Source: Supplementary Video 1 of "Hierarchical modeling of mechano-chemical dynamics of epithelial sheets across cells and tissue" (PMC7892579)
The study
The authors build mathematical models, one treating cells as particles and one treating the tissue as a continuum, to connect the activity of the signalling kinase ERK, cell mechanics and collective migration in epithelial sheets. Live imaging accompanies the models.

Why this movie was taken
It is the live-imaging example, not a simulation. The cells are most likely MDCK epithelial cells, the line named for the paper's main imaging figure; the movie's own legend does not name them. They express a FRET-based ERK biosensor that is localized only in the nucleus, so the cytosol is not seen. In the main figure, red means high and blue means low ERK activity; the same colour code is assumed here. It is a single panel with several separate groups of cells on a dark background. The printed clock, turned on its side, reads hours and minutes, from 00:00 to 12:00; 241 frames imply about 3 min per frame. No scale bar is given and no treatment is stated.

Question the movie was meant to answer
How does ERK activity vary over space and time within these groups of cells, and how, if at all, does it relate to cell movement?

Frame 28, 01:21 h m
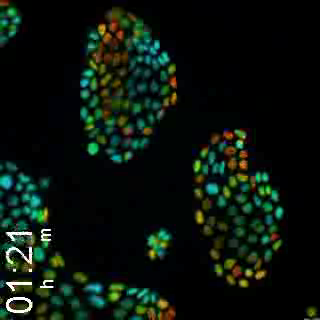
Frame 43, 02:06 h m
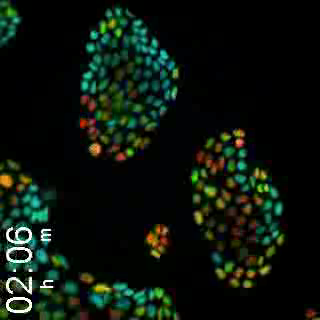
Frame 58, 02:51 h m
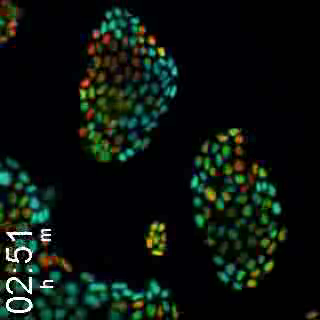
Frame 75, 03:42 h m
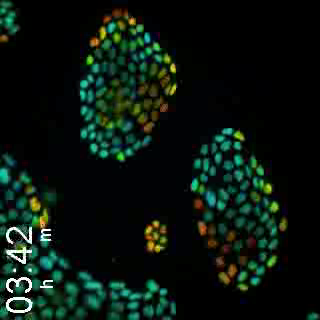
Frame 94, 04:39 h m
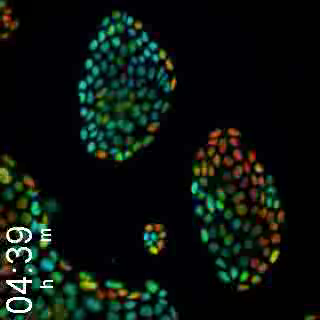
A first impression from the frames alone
ERK activity may complete a full re-entrant circuit of the island and re-excite the flank where it began. Seen in frames: the same flank is active near 02:24. Activity then reaches the upper interior by 03:03, the facing flank by about 03:24-03:42, the opposite end by 04:06-04:27, the starting corner by 04:48, the original flank again by 05:24 and the tip near 06:09. Flank and tip region thus recur after roughly three hours. The notes treat the later part as possible new starts. Inference: a closed excitable rim with a mostly quiet core could sustain one circulating pulse, or a rotor around a core phase singularity, with no fixed pacemaker. The circuit takes longer than the local silent period of about an hour, which re-entry requires. The pulse is weak along the opposite end near 04:39, and several flank cells were already on by 05:09, so continuity is unproven.

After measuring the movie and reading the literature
ERK waves circle a cell island, with breaks
In one island of epithelial cells, waves of ERK activity run mostly clockwise for twelve hours, as the authors reported, but the one full lap singled out here does not hold up as a single unbroken pulse.

The movie shows islands of epithelial cells with a nuclear ERK sensor. The first reader proposed that in the largest complete island one ERK pulse travels right round the rim and re-excites the flank where it began.

The test that claim needs is continuity, and it came out against it. In a matched test, the best clockwise path from the left flank at 2.5 h back to it is no better than shuffled data (p = 0.26). A looser version gave a borderline pass, so the answer depends on settings. In the images only one or two cells bridge the lower-left corner at about 4:24-4:42, a flank cell turns on ahead of the front, and another focus appears on the upper-right rim. Phase around the rim winds clockwise before about 4.5 h and after about 6.1 h, but not between, in all six smoothing settings and all four rim depths. The core is not quiet either: the front crosses it near 3 h. Both refuting signs named by the first reader are at least partly present.

The sequence itself is real. Rim activity runs lower end, left flank, right flank, lower end, lower-left corner, left flank, tip, at close to the listed times. The clockwise bias exceeds shuffled data in both halves of the movie, and compression keyframes alone keep the order. Of six laps tried, three beat the null; two of these are late, overlap and fall when the rim is brighter. A transient rotor after 6 h is thus possible, not shown.

The best account is clockwise-biased waves whose circuits break and restart. Why they are clockwise is untested. Rim cells drift counter-clockwise in both islands measured (19 of 20 and 20 of 20 intervals), but in the elongated one the wave winding reverses while the cells keep going. That counts against a simple rule that cell rotation sets wave direction.

The authors already report the main phenomenon. Their legend states clockwise ERK waves with counterclockwise cells, and supplemental figure 1 shows this island at 7:00-10:12. Figures 1 and 5 do not show it. I found no claim of a complete lap or re-entry. Models predict spirals in ERK-inspired tissue, and failing and newly spawned ERK fronts; helical ERK waves opposite to cell flow are known in cochlea.

What is left is small: rotation in one island is intermittent, with one clear loss and one return in the same sense, which chance alone would give half the time. There was no perturbation, and colour is compressed. Tracked nuclei in raw ratio images from more islands would decide it.

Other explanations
1. Strict re-entry of one pulse across 2.5-5.5 h (about 10%). For: nearly monotone onsets 205 -> 350 deg at 4.4-5.85 h and the looser path test. Against: matched path test p 0.26, bridge of 1-2 cells, early flank cell, right-rim focus, winding 0 in all settings, and a lone 2D singularity leaving the lower end near 4.4 h.
2. A rotor later in the movie, about 6.1-11.8 h (about 30%, compatible with the best explanation). For: winding -1 or -2 for most of it; 2 overlapping laps beat the null. Against: breaks in several settings, double fronts, brighter rim, smeared interior.
3. Independent starts that only look like rotation (about 15%). For: new foci, failed lap tests in 3 of 6. Against: direction bias and winding beyond shuffled nulls.
4. Fixed source near the lower end (untested): the 180 deg sector fires at 6.25, 7.4 and 9.9 h.
5. Compression or display artefact (under 5%). Against: keyframe-only order and the paper's sharp snapshots at 7:00-7:48.

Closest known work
Nearest: PMC7892579 (source; text searched, supplement and Figs 1 and 5 opened): same movie and island, same clockwise ERK and counterclockwise cells. Left as new: only the lap test and the breaks in rotation.
PMC7935486 (passages opened): helical ERK waves with opposite cell flow in the cochlear duct; no closed circuit on an island.
PMC12395394 (passages opened): vertex model with ERK-inspired activation gives self-sustained spiral pairs; theory.
PMC11902151 (passages opened): stochastic MAPK/ERK front model with propagation failure and new front spawning; simulated channels, not islands.
PMC8548211 (passages opened): MDCK ERK waves, sometimes in random directions far from leader cells; no rotation found with the words searched.
PMC9943890 (passages opened): free T84 colonies rotate; no ERK measurement found.
PMC4337632 (abstract only): radial ERK spread in mouse skin.

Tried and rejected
Persistent central singularity: several moving ones of changing net charge; interior smeared, so weak evidence. Steady 3 h period: rejected. Cell rotation setting wave direction: weakened by the second island. Duplicated frames: none. Drift: sampled centroid stays within about 6 px. Elongated island as a negative control: not negative, but unstable in direction. Not possible here: tracked nuclei in raw ratio images, more islands, or blocking a rim sector.

